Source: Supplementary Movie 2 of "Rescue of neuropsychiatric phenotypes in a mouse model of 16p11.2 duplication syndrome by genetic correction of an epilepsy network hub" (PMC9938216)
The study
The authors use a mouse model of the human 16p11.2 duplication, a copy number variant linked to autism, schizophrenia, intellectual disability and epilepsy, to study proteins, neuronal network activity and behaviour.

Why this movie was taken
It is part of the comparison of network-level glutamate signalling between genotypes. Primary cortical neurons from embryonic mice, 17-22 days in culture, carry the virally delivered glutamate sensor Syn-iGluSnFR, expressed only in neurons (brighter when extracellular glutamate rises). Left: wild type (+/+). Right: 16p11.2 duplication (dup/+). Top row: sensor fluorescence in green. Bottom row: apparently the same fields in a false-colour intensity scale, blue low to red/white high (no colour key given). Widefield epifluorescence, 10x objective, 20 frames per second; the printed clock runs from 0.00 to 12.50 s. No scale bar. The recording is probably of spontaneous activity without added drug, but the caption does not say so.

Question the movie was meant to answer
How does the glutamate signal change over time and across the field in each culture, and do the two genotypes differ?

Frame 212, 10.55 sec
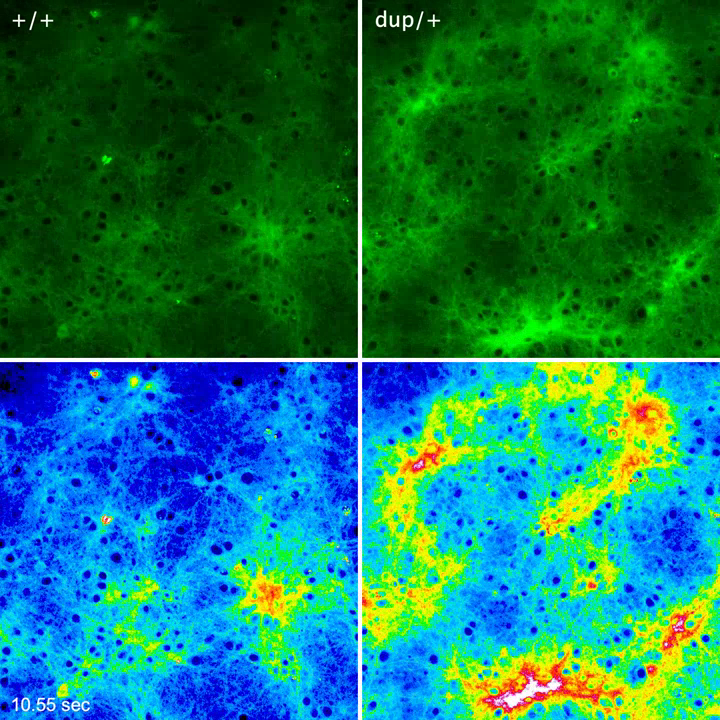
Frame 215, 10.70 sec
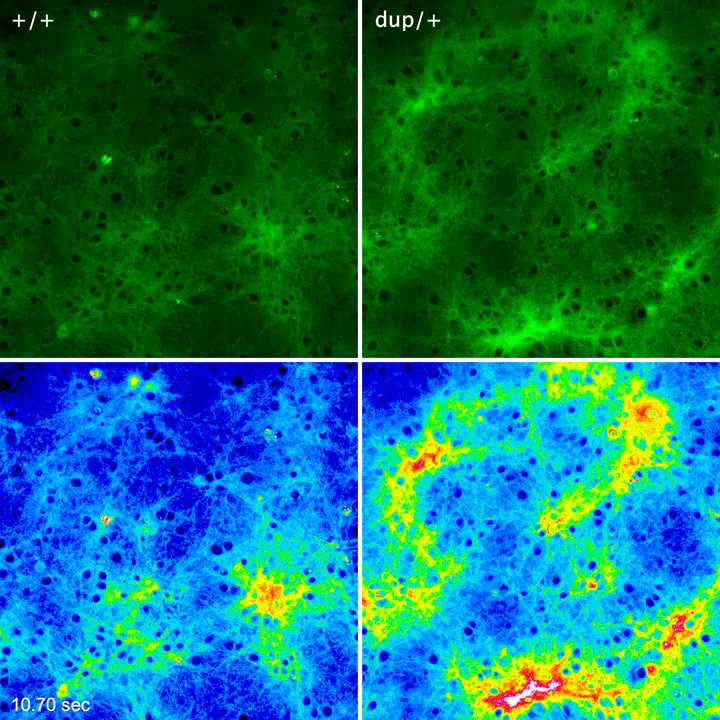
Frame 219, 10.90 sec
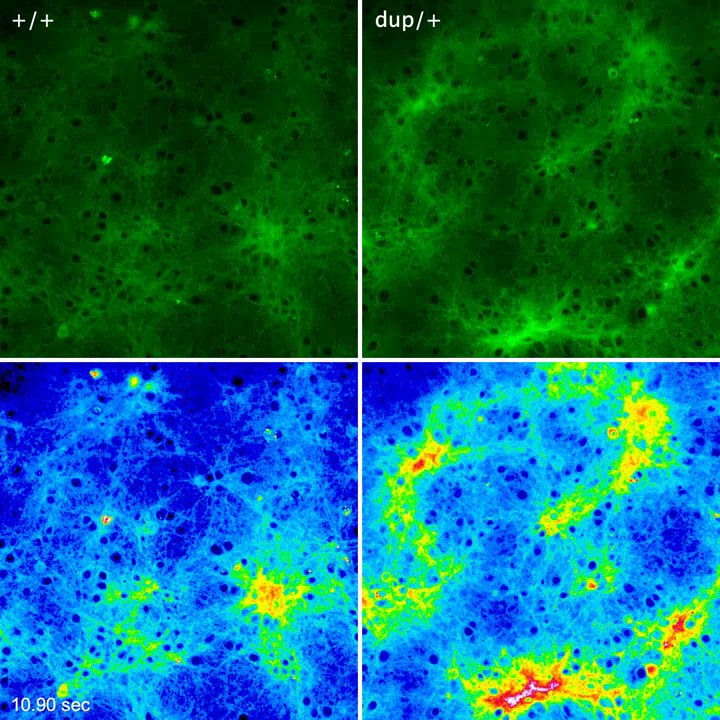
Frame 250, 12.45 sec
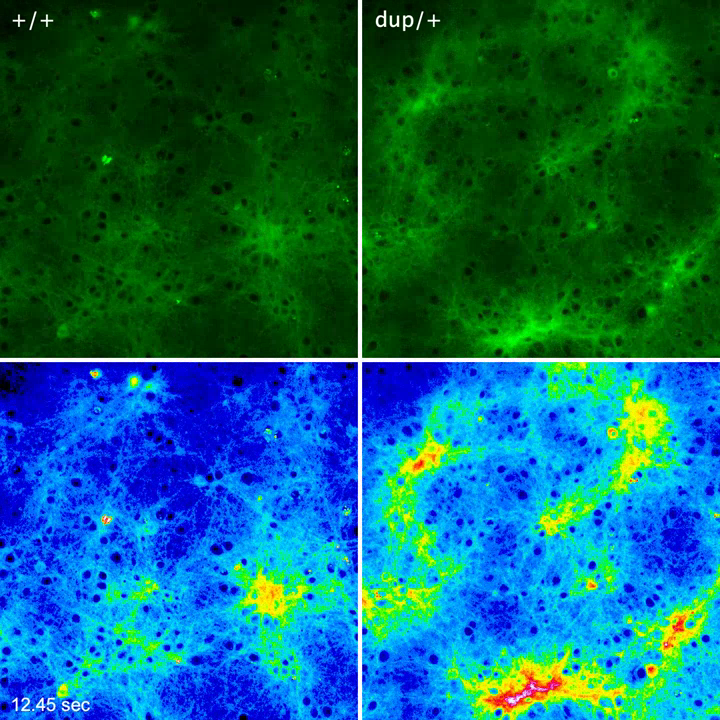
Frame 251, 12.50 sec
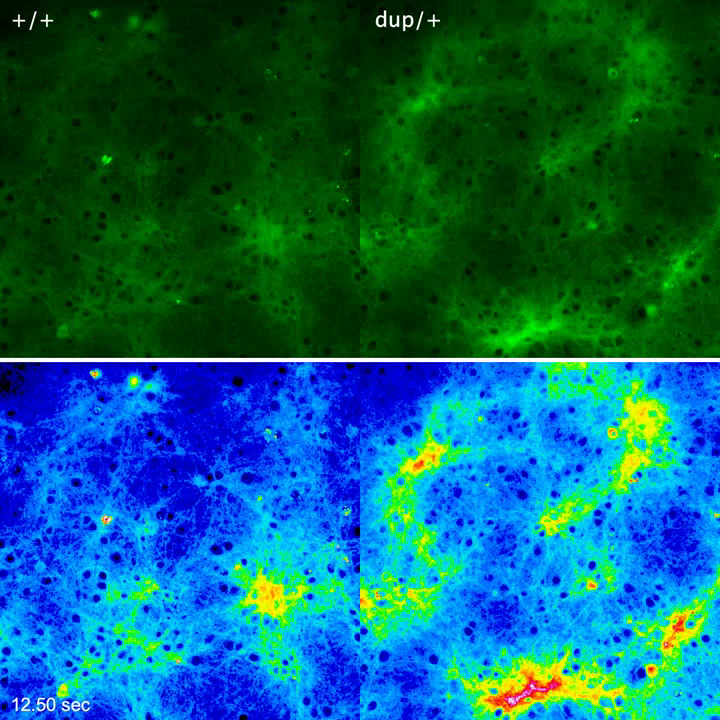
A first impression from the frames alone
Glutamate in dup/+ does not clear after the large burst, but stays on a raised shelf. Seen: after the second dup/+ burst, sensor signal falls to about a fifth to a quarter of its rise and stays there, about 15% above the starting level at 12.50 s and about 3 s after onset. Frame 251 is a freshly encoded image and still exceeds frame 186, which has the same softened look, so carried-over compression does not explain the shelf. Known: single release events are cleared far faster. Inference: an ongoing source (asynchronous release, desynchronised firing) or a change in clearance (loaded transporters, dense sensor buffering) is needed. A purely passive tail should keep falling; a shelf that holds for more than a second favours continuing release. The 16p11.2 interval includes PRRT2, a presynaptic protein that affects release synchrony, so a dosage effect on asynchronous release is a testable guess.

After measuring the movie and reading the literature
Glutamate shelf is repeated network-wide re-ignition
After the one very large glutamate burst filmed in the duplication culture, the signal stays raised while the whole field fires again in at least two small synchronous pulses; the flat look of the shelf comes from video compression, and whether the gene duplication causes this is untested.

What could not be tested comes first: there is one large duplication burst in one field, no drug was applied during its tail, and no raw data were available. Mechanism and genotype cause therefore stay open.

The first reader saw that glutamate in the duplication culture stays on a shelf after the large burst. The raised level is real: the freshly written last frame still stands 23% of the burst's rise above the start, against about 10% in wild type. The flatness is not. The encoder leaves slowly changing green blocks untouched, so the green trace freezes and then drops in the last frame, in both cultures.

The false-colour panels are rewritten in practically every block of every frame. Converted back to intensity, they show the dup/+ signal falling until 11.10 s, jumping across the whole field at 11.15 s, sagging, rising weakly near 11.6 s, sagging, and rising again near 12.0 s. The steepest frame is shared by 64, 37 and 60 of 64 blocks, against at most 18 in quiet windows and 13-17 in wild type at the same times; the small dup event, a positive control, gives 64. The pulses are also in the raw colours, and the two largest in green. They follow the map of an ordinary small event and hardly touch weakly responding spots, so lamp or focus is unlikely.

I conclude that, in this one burst, the shelf includes repeated synchronous re-ignition: a reverberating network burst. A passive tail cannot rise. An isolated event clears with a time constant of 0.26 s, but the main burst decays at 0.58 s. With the slower rate, release between pulses falls to zero, so continuous asynchronous release is not shown and slowed clearance may contribute. The reader's inference of ongoing release holds; the asynchronous mechanism and the PRRT2 link are unsupported here, and published PRRT2 work concerns loss.

The paper reports larger large-event amplitude in dup/+, with unchanged overall half-width and KCl decay. Its Fig. 5b draws a secondary peak on 2 of 3 large dup events, without comment. Against a duplication effect, its Fig. 2d shows split network events in wild type and mostly single ones in dup. Fragmented bursts are known in diseased and, rarely, healthy cultures, and repetitive synchronous glutamate transients in a Rett model. This is a new case of a known kind; a count over the authors' existing recordings would decide whether genotype matters.

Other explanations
1. Slow clearance alone (loaded transporters, sensor buffering): a passive tail cannot rise and this one rises at least twice. About 0.05 as sole cause; as a partner it is open, since the main burst decays with tau 0.58 s against 0.26 s for a small event and the tau sweep allows it.
2. Purely asynchronous, desynchronised release (first reader's favourite): predicts a smooth tail, not 64/64 blocks in one 50-ms frame. About 0.07 as main cause; a contribution between pulses is possible but depends on assumed tau.
3. Compression hysteresis: real, explains the flatness and about a quarter of the green shelf, but not the residual in frame 251 nor the pulses. About 0.01 as sole cause.
4. Illumination, focus or display change: disfavoured by a check. About 0.02. Pulse maps also correlate with resting brightness (r 0.70-0.82), so this rests on the regression and the weakly responding spots.
5. Genotype versus burst size or culture layout: not separable. In pixels of similar peak rise the residual at 12.5 s is 1.3% in WT and 17.3% in dup, but this does not match network burst size, and the dup field is clumped.
6. PRRT2 dosage: untested; PRRT2 loss, not gain, raises the asynchronous/synchronous ratio (PMC4826441).

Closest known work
Nearest opened: PMC11589196, fragmented network bursts in patient-derived neurons; says reverberations also occur, relatively rarely, in healthy rodent cultures, and that synaptic depression with asynchronous release, NMDA current or facilitation supports multiple fragments. Same: main burst followed by repeated synchronous fragments. Differs: electrodes and model, human neurons, other genes.
PMC4446271 (opened): evoked reverberating bursts of 2-5 s in small hippocampal networks. Same time scale; evoked, not glutamate imaging.
PMC6157837 (opened): neuronal iGluSnFR in Rett-model slices shows repetitive synchronous glutamate transients in phase with spike bursts, frequent in mutant and rare in WT, TTX/CNQX-sensitive. Same sensor class; slower separate transients, slices, other gene.
PMC4826441 (opened): PRRT2 silencing raises the asynchronous/synchronous ratio; loss, not duplication.
Not opened: PMC5802926 (superbursts), PMC8131375 (16p11.2 dopaminergic networks).
Left as new: only that such a re-ignition train is seen with a glutamate sensor in one 16p11.2 dup/+ cortical culture.

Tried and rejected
Green-panel trace as a time course: rejected, unchanged blocks are skipped. Passive exponential tail as sole cause: rejected, the signal rises again. Colour conversion as the source of the pulses: rejected, raw warm-pixel counts show all three. Chance coincidence of blocks: rejected against quiet windows (18/64 maximum). Lamp/focus: not the cause. Local hot-spot origin: rejected, residual fraction is 23-26% across peak-rise bins. My earlier reading that release never stops between pulses: withdrawn, it depends on assumed tau. Genotype comparison in matched pixels: cannot separate genotype from burst size. Movie 1 as a replicate: not comparable.

